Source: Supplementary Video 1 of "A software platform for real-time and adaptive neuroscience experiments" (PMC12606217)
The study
The authors present improv, software that analyses and models data during an experiment. Here a prerecorded two-photon calcium recording is streamed from disk at its original rate (3.6 frames/s), as a simulated live experiment.

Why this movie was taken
It is a screen recording of the display. The 6-day-old zebrafish larva expresses GCaMP6s (brighter when calcium rises) in almost all neurons; gratings shown from below alternate between moving (4.2 s, eight directions) and stationary (5.3 s). Bottom left: raw frame. Bottom centre: processed frame, detected neurons coloured by preferred direction (green hues, forward); green lines, model-estimated strongest connections to a clicked neuron. Bottom right: estimated connection weights. Top: population average (white) and selected neuron (red; colours as labelled on screen), with polar direction tuning plots beside them; top right, model-fit curve. Trace and fit axes count imaging frames. Coloured bars above the trace probably mark stimuli (not stated for this video). No scale bar; playback speed not stated.

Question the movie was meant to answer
How do neural activity and the on-screen estimates of direction tuning, connections and model fit behave as frames arrive?

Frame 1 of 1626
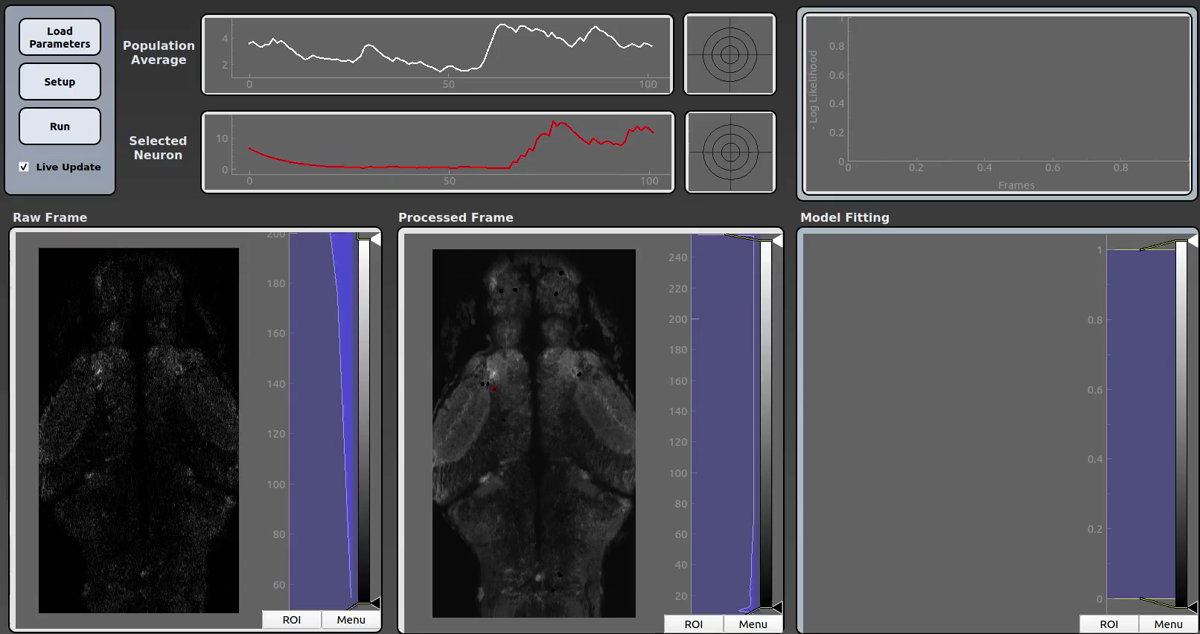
This is the brain of a 6-day-old zebrafish larva seen from above, nose at the top: paired forebrain lobes, then the midbrain with the oval, layered tectal neuropil on each flank, then cerebellum and hindbrain. Nearly every neuron makes GCaMP6s, so spiking that admits calcium brightens the cell, and the signal outlasts the spikes by seconds. In larval zebrafish, retinal motion signals reach the pretectum and tectum; pretectal cells combine the two eyes' input and help drive hindbrain swimming and turning circuits, so the fish follows drifting scenery. The gratings probe which neurons prefer which direction, and the model estimates which cells' activity predicts others'. Its connections are statistical, not demonstrated synapses.

The brain is already active. Calcium is brightest in paired clusters beside the front of the tectum, probably pretectum. Over about 100 frames (28 s), the population average sinks, then climbs steeply just before frame 60. The selected neuron, near one of these clusters, decays to baseline, stays quiet, then rises from about frame 65, slightly later than the population. With no stimulus bars shown, this could be visual or spontaneous activity. The few detected cells are still dark, and the tuning plots, weights and fit are empty: activity is recorded, but no preference or connection has yet been estimated.

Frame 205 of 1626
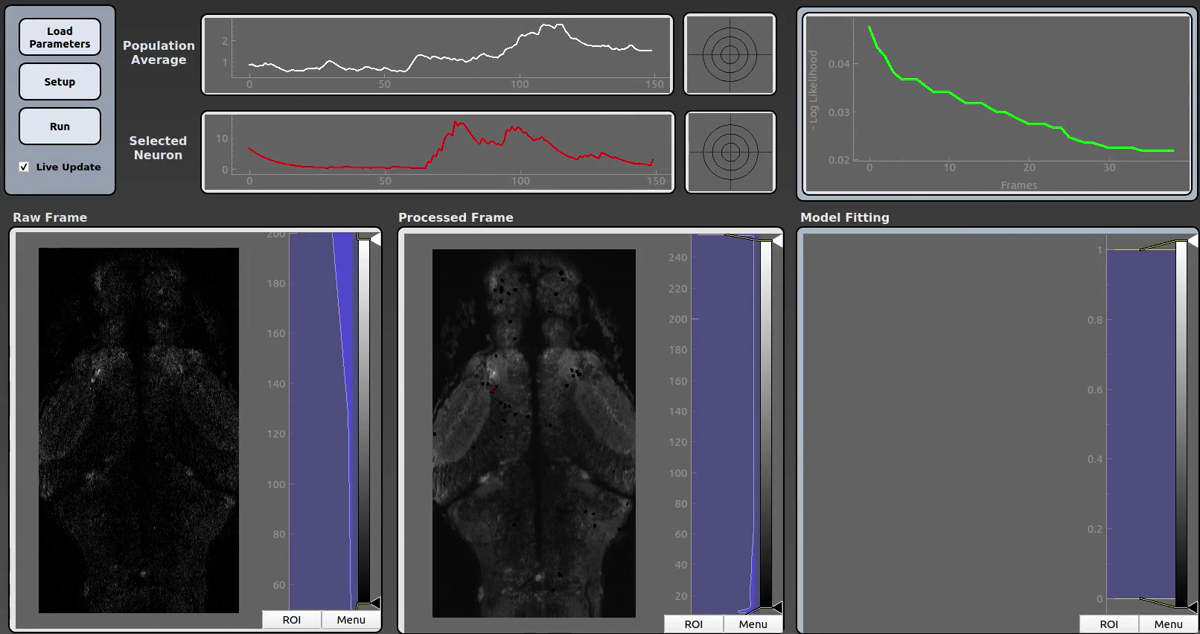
The selected neuron's burst is ending. After its second peak near imaging frame 97, its calcium falls to near baseline over about 25 frames (7 s), with a shoulder and later small bumps. This is slow enough to suggest tapering spiking plus slow GCaMP6s decay. An uptick at the last frames is too short to call a new response.

Many more neurons have now been detected, in the forebrain, around the front of the tectum, along the medial midbrain and in the hindbrain. They were probably picked up as they became active. With them included, the population average peaks near frame 110, when the selected cell is already declining, so activity is staggered across cells. This revises the earlier note: the steep climb near frame 60 came from only a few cells and is now a modest step.

The model's error roughly halves over about 38 frames, then flattens. It is predicting activity better, though the quieter population may also be easier to predict. Tuning and connections remain empty, and no stimulus is marked.

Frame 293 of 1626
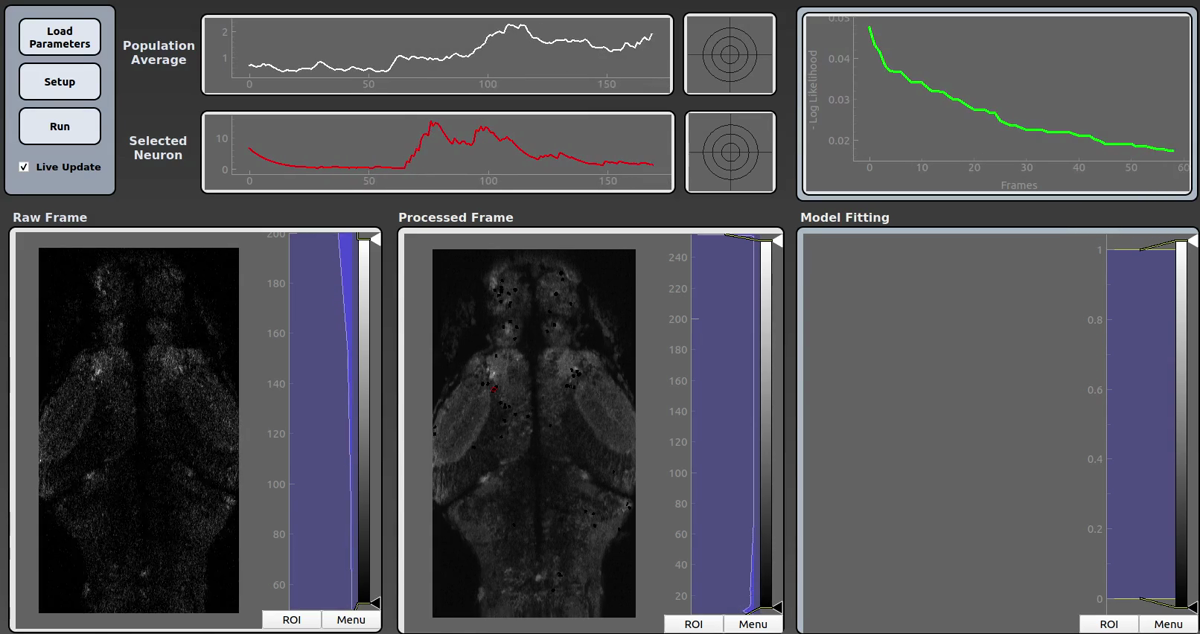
The population is becoming active again without the selected neuron. Over about 20 new imaging frames (5.5 s), average calcium dips near frame 150, then climbs unevenly to roughly 1.9. The selected cell, beside the front of the tectum, stays low, and its earlier uptick does not grow into a response. This supports staggered activity: other cells are probably spiking now, while this one lacks enough drive or is inhibited. With no stimulus marked, visual and spontaneous causes remain open.

A few more neurons have been detected, mainly in the forebrain and along the medial midbrain. The whole average is redrawn with its old peak lowered from about 2.7 to 2.2, probably because the added cells were quieter then.

The earlier flattening of the model's error was only a pause: it falls further, from about 0.022 to 0.0175. Because population activity is rising, a quieter brain is now a weaker explanation for the better fit. Tuning and connections remain empty.

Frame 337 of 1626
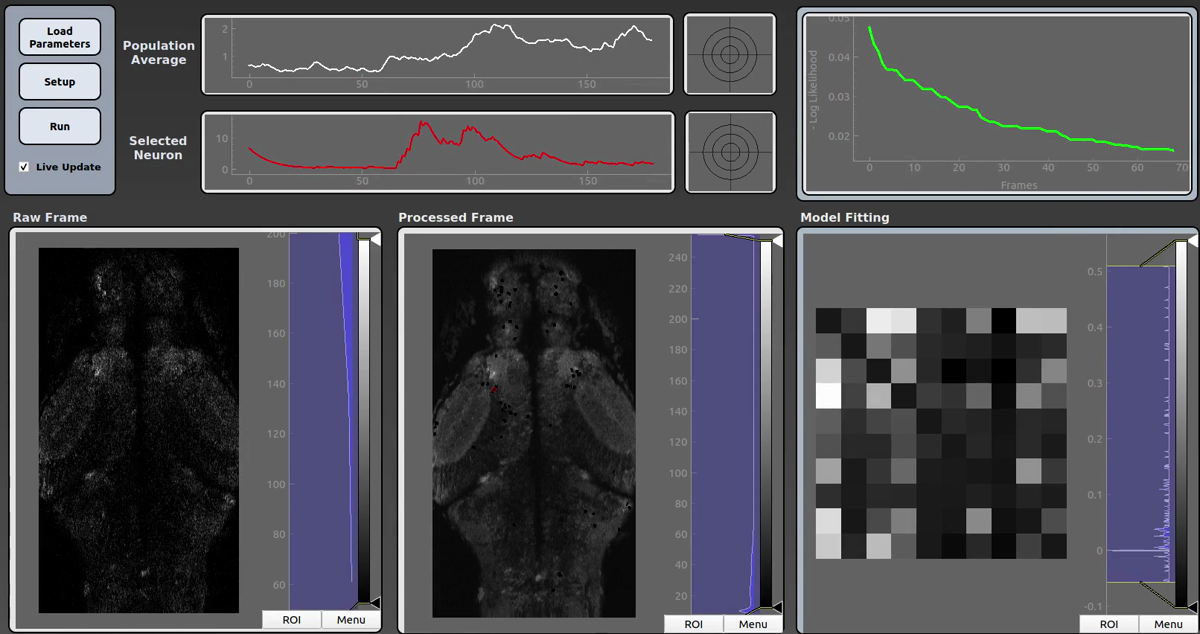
The renewed population activity is already fading: average calcium peaks near imaging frame 170 at about 2.1, then falls to about 1.6 within roughly 10 frames (3 s). The selected neuron stays low throughout, so it took no visible part in this wave.

The model now gives its first connection estimates, for ten neurons. Most weights lie near zero, a few reach about 0.5, and some are slightly negative. One neuron has strong weights with four others, and these pairs are strong in both directions. Such near-symmetry suggests cells that rise and fall together, probably through shared input, rather than one-way synaptic drive. Slow GCaMP6s decay could also blur who leads. The grid is unlabelled, so these cells cannot be placed in the brain.

The weights do not visibly change after appearing, though the model's error still creeps down to about 0.0165, so the grid is probably a snapshot rather than proof of stable coupling. Tuning remains empty, with no stimulus marked.

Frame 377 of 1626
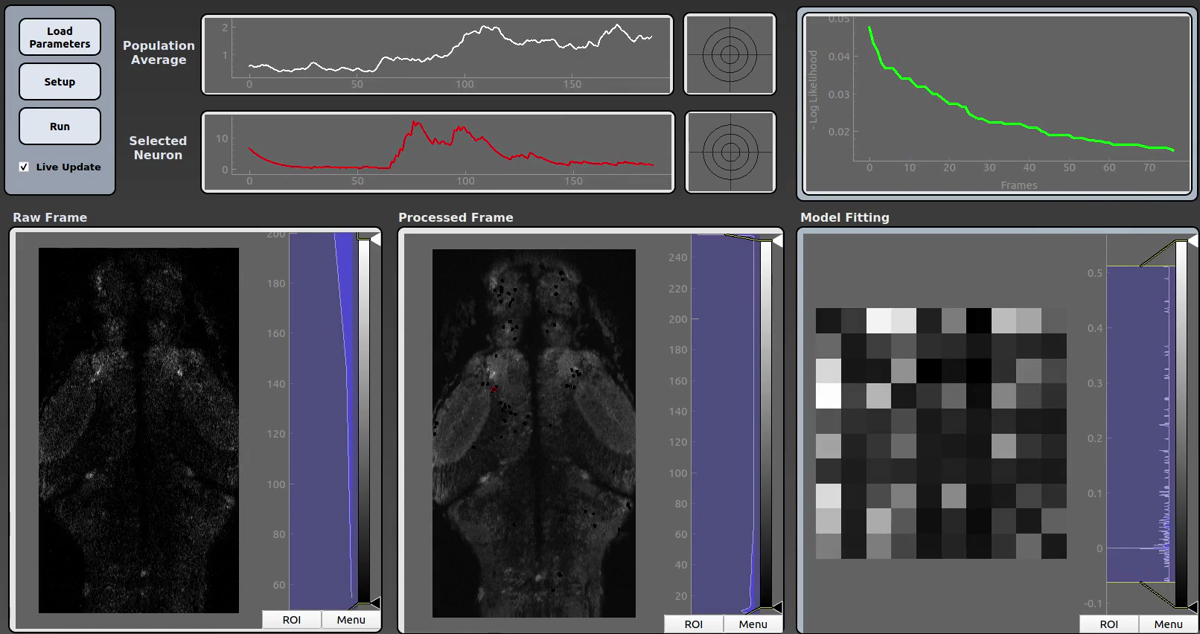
The brain's activity is holding at an intermediate level: over about seven new imaging frames (2 s), the population average stops falling and hovers near 1.6, still well above its starting level. The selected neuron stays low, so other cells keep the average up, helped by slow GCaMP6s decay.

The grid refreshes once and then holds, supporting the idea that it is a periodic snapshot. One weakly linked neuron appears to drop out of the ten, the cells after it move up one place, and a newcomer with moderate weights to the hub neuron joins at the end. The hub's strong two-way pairings survive nearly unchanged, apart from slight weakening in one. So this group's shared activity pattern is probably consistent across the new data, although two seconds is a short test and common input remains the simplest explanation.

The model's error falls further, to about 0.015. Tuning remains empty, with no stimulus marked.

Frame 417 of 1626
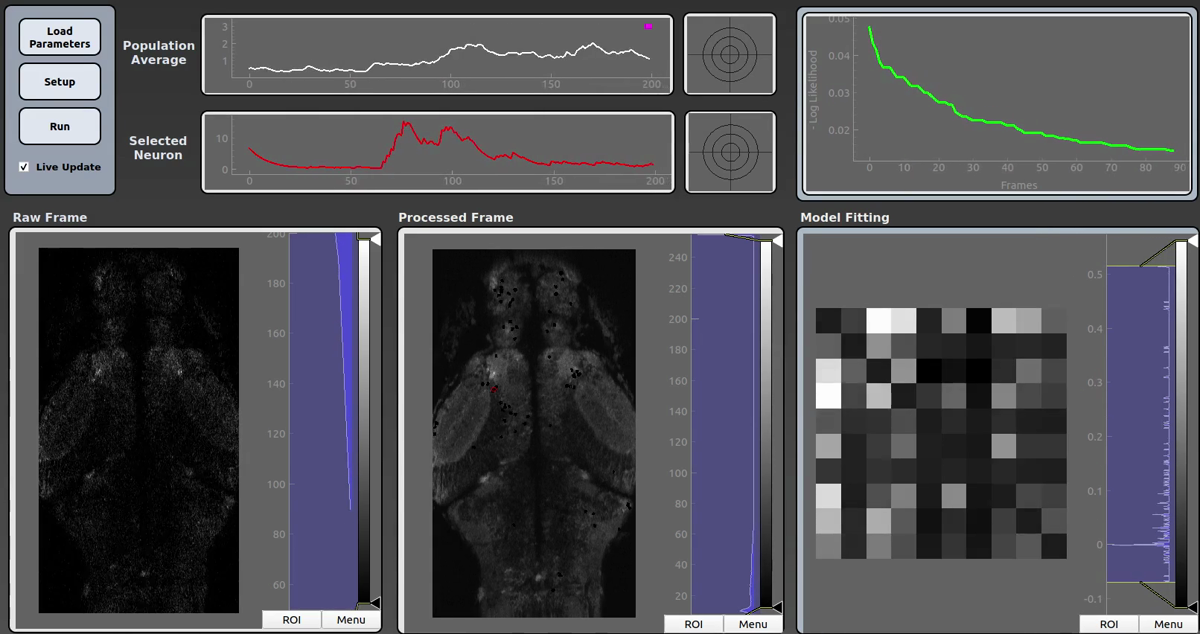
The first marked stimulus has probably just begun, as a bar starts near imaging frame 196, about 1 s before the end of the traces. The brain meets it while its activity is declining: the population average drops from about 1.6 to 1.1 over roughly 10 frames (3 s). That fall starts before the bar, so it is more likely the previous wave's GCaMP6s signal decaying as spiking tapers than a response to the grating. The selected neuron stays near baseline, with no clear response. One second is short for slow GCaMP6s to show a population response, and tuning remains empty.

The connection grid briefly shows a different set of ten neurons, including a strongly paired newcomer, then returns to almost the earlier set. The swap noted before was therefore probably not a lasting change in coupling, but a shift in which similarly ranked cells are displayed. The hub's strong two-way pairings persist throughout, supporting a stable co-active group. The model's error edges down to about 0.014.

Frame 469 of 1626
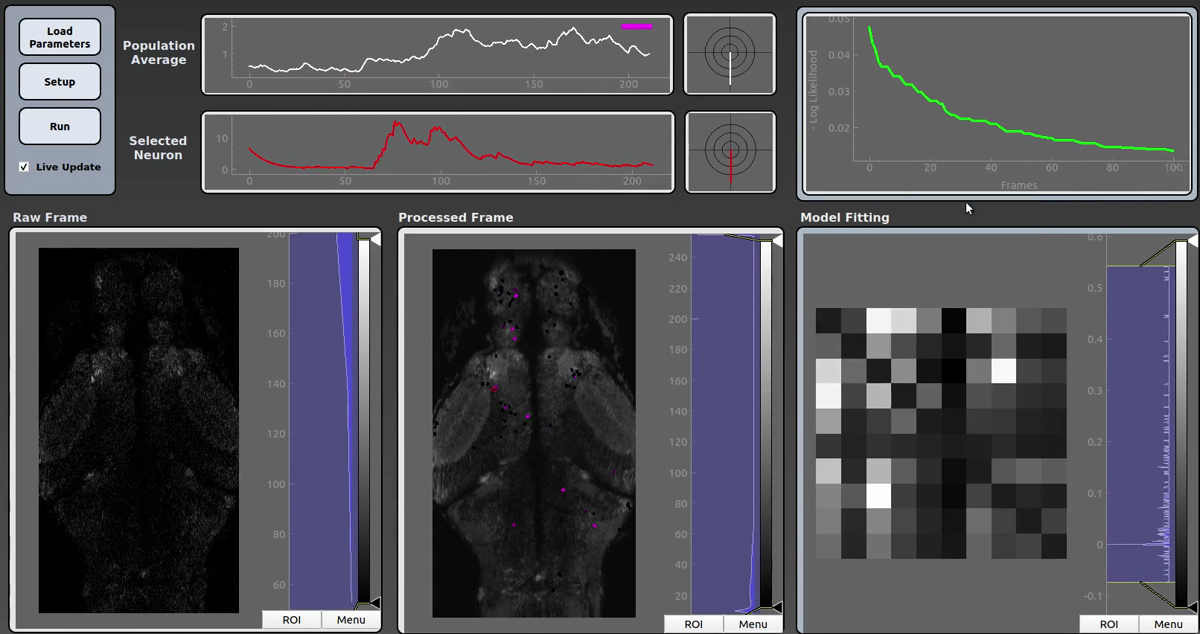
The brain has now had nearly a full motion period, about 15 imaging frames (4 s), yet shows no strong overall response. Average calcium keeps drifting down to about 0.8, then recovers slightly to 1.0 in the last frames, and the selected neuron stays near baseline. Activity left from the previous wave could mask a small response.

The first tuning estimates appear: the population and the selected neuron both get one spoke in the same direction, and a handful of cells in the forebrain, midbrain and hindbrain take the colour of the stimulus bar. With only one direction tested, even residual or spontaneous calcium can be credited to it, so none of this demonstrates a preference. Most detected cells remain uncoloured.

A strongly paired cell joins the displayed connections, probably the newcomer glimpsed earlier, its two-way link with one of the hub's partners now among the strongest. The hub's two main pairings persist, so the co-active group probably includes more cells than the grid shows at once. Model error edges down to about 0.0135.

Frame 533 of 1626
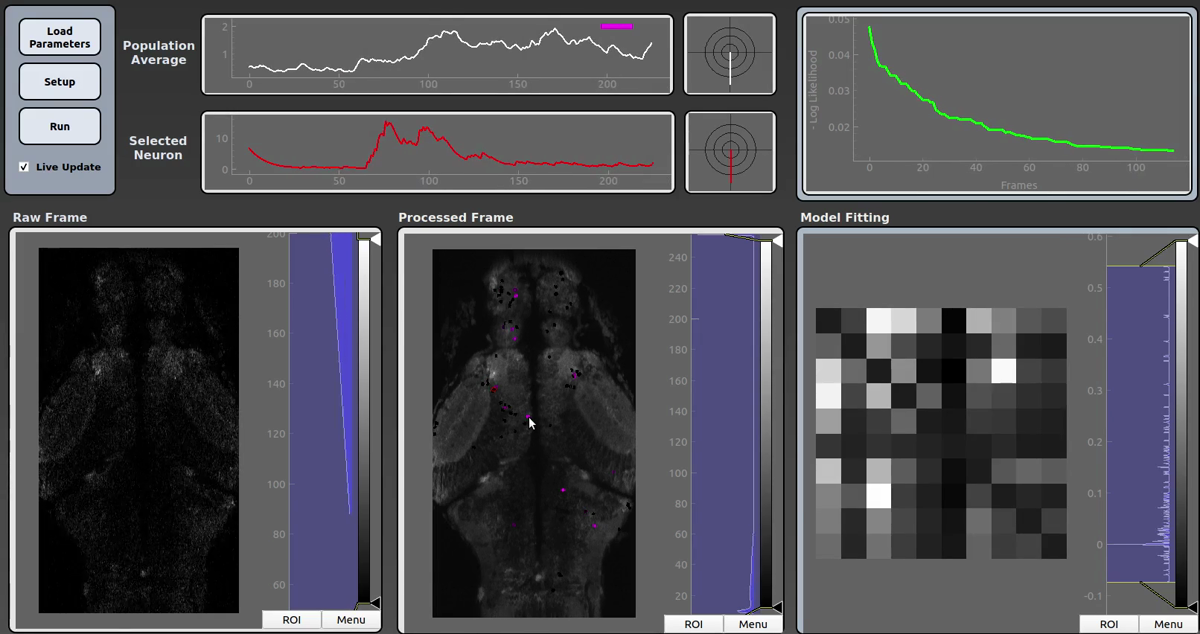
The brain is becoming more active again, mostly after the motion has stopped. The stimulus bar ends near imaging frame 214, and over the next 10 or so frames (3 s) the population average climbs from about 1 to 1.4. This could be a response to motion offset, a delayed motion response smoothed by GCaMP6s, or another spontaneous wave. Unmarked waves earlier reached higher, and one trial cannot separate these. The selected neuron again stays near baseline, so its single tuning spoke still does not show a real preference.

Tuning is shifting in a few cells: one hindbrain cell loses most of its colour, while one beside the front of the tectum gains some. If colour strength follows response strength, these estimates are still being revised as calcium changes.

The displayed weights hold and model error barely falls, to about 0.013. The fit is levelling off without visibly worsening as activity rises, although the unchanged grid may simply not have refreshed.

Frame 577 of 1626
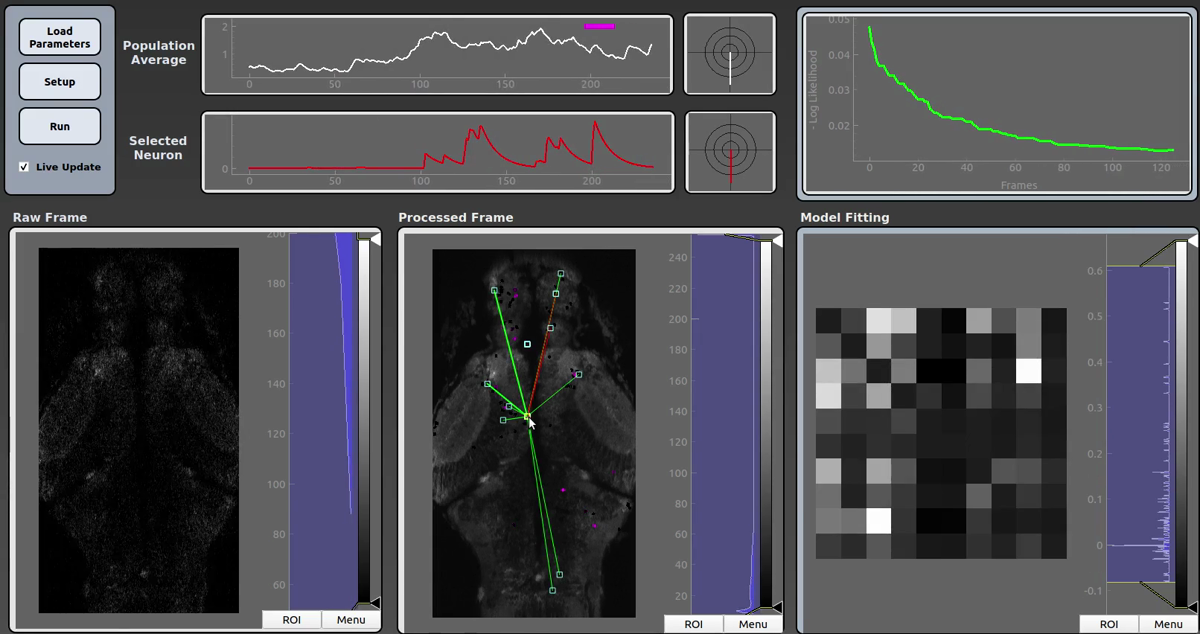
A different neuron is now being followed, a cell near the midline between the two tecta, and it behaves unlike the first. Its calcium rises abruptly and decays smoothly over several seconds, as expected from brief spike bursts followed by slow GCaMP6s clearance. One of its largest transients peaks near imaging frame 203, about 2 s after the marked motion begins. This could be a visual response, but similar bursts came before any marked stimulus, so its single tuning spoke still shows no preference. The population average dips and recovers to about 1.4.

The model links this cell to others in the forebrain, beside both tecta and in the hindbrain. Such long reach probably reflects brain-wide shared activity more than direct wiring. One forebrain link is drawn differently, perhaps because its weight is negative.

The grid refreshes, keeping its strongest two-way pairing. Two displayed cells now have small, one-way negative weights, so shared input does not explain every estimate. Model error stays near 0.013.

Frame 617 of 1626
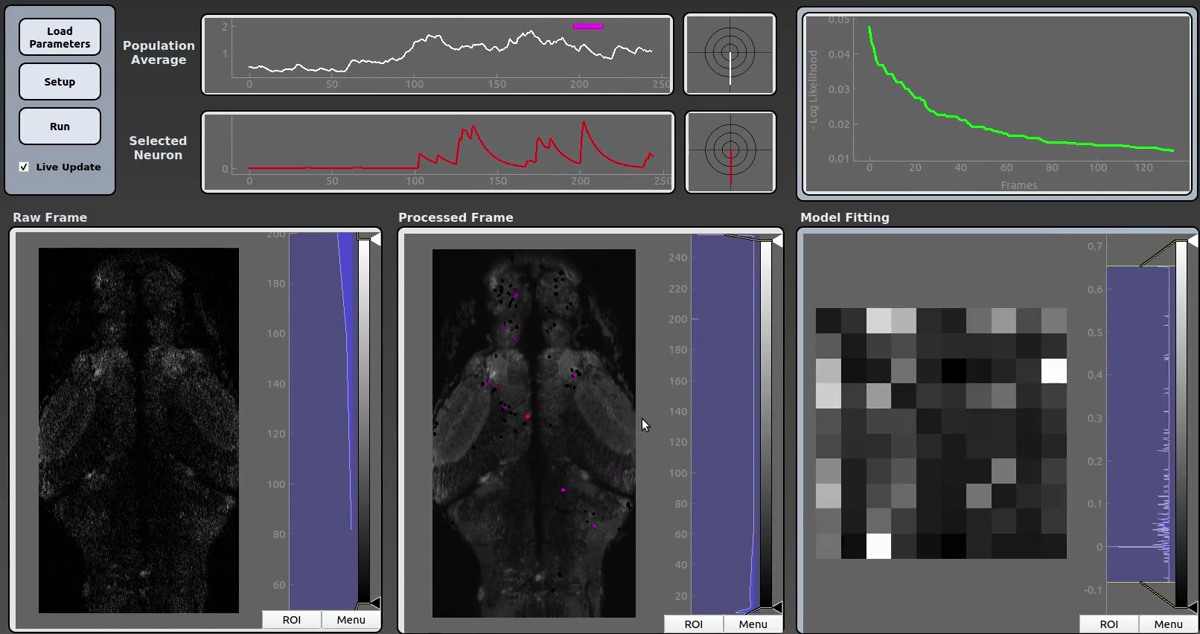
The midline neuron is becoming active again after about 10 s of uninterrupted calcium decay. Its signal reaches baseline near imaging frame 235, then rises within a few frames (about 1 s) to roughly a third of its largest transient, consistent with a small spike burst. The population average meanwhile slips from about 1.4 to 1.1, so this cell is again out of step with the average. No second stimulus bar has appeared, and the burst comes about 7 s after the marked motion ended. Spontaneous firing would fit, but with the stated 5.3 s stationary period the next motion was due near imaging frame 233, just before the burst, so an unmarked or late-marked stimulus fits as well; the single tuning spoke remains weak evidence of preference.

The drawn connections vanish when the display changes, not because coupling is lost. In the grid, the cell in the strongest pair drops out and then returns with a similar weight, near 0.65, while the hub's main pairings persist. This supports changing display selection around a stable co-active group. Model error edges down to about 0.0125.

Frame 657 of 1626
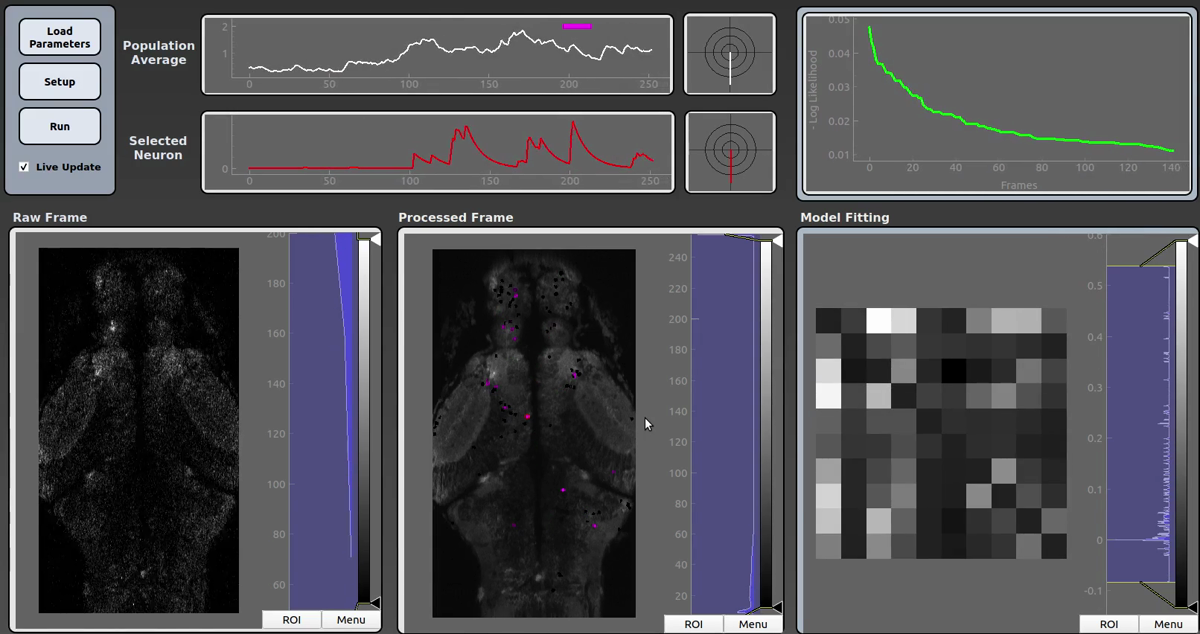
The midline neuron's new burst is already over: its calcium peaks near imaging frame 244, then slips back over the last seven or so frames (2 s), while the population average stays near 1.1. No bar has appeared, so spontaneous firing and a response to an unmarked stimulus both remain open.

A small site on one side, just behind the forebrain lobes and perhaps in the habenula, brightens, suggesting local firing that barely affects the average. One hindbrain cell also gains colour without a new bar. That fits either a still provisional estimate or a motion the display did not mark.

In the grid, the strongly paired cell is replaced by others moderately linked to the hub. The hub's top pairing stays near 0.54, again supporting a stable co-active group. Model error drops to about 0.011, so the recent levelling off was another pause.

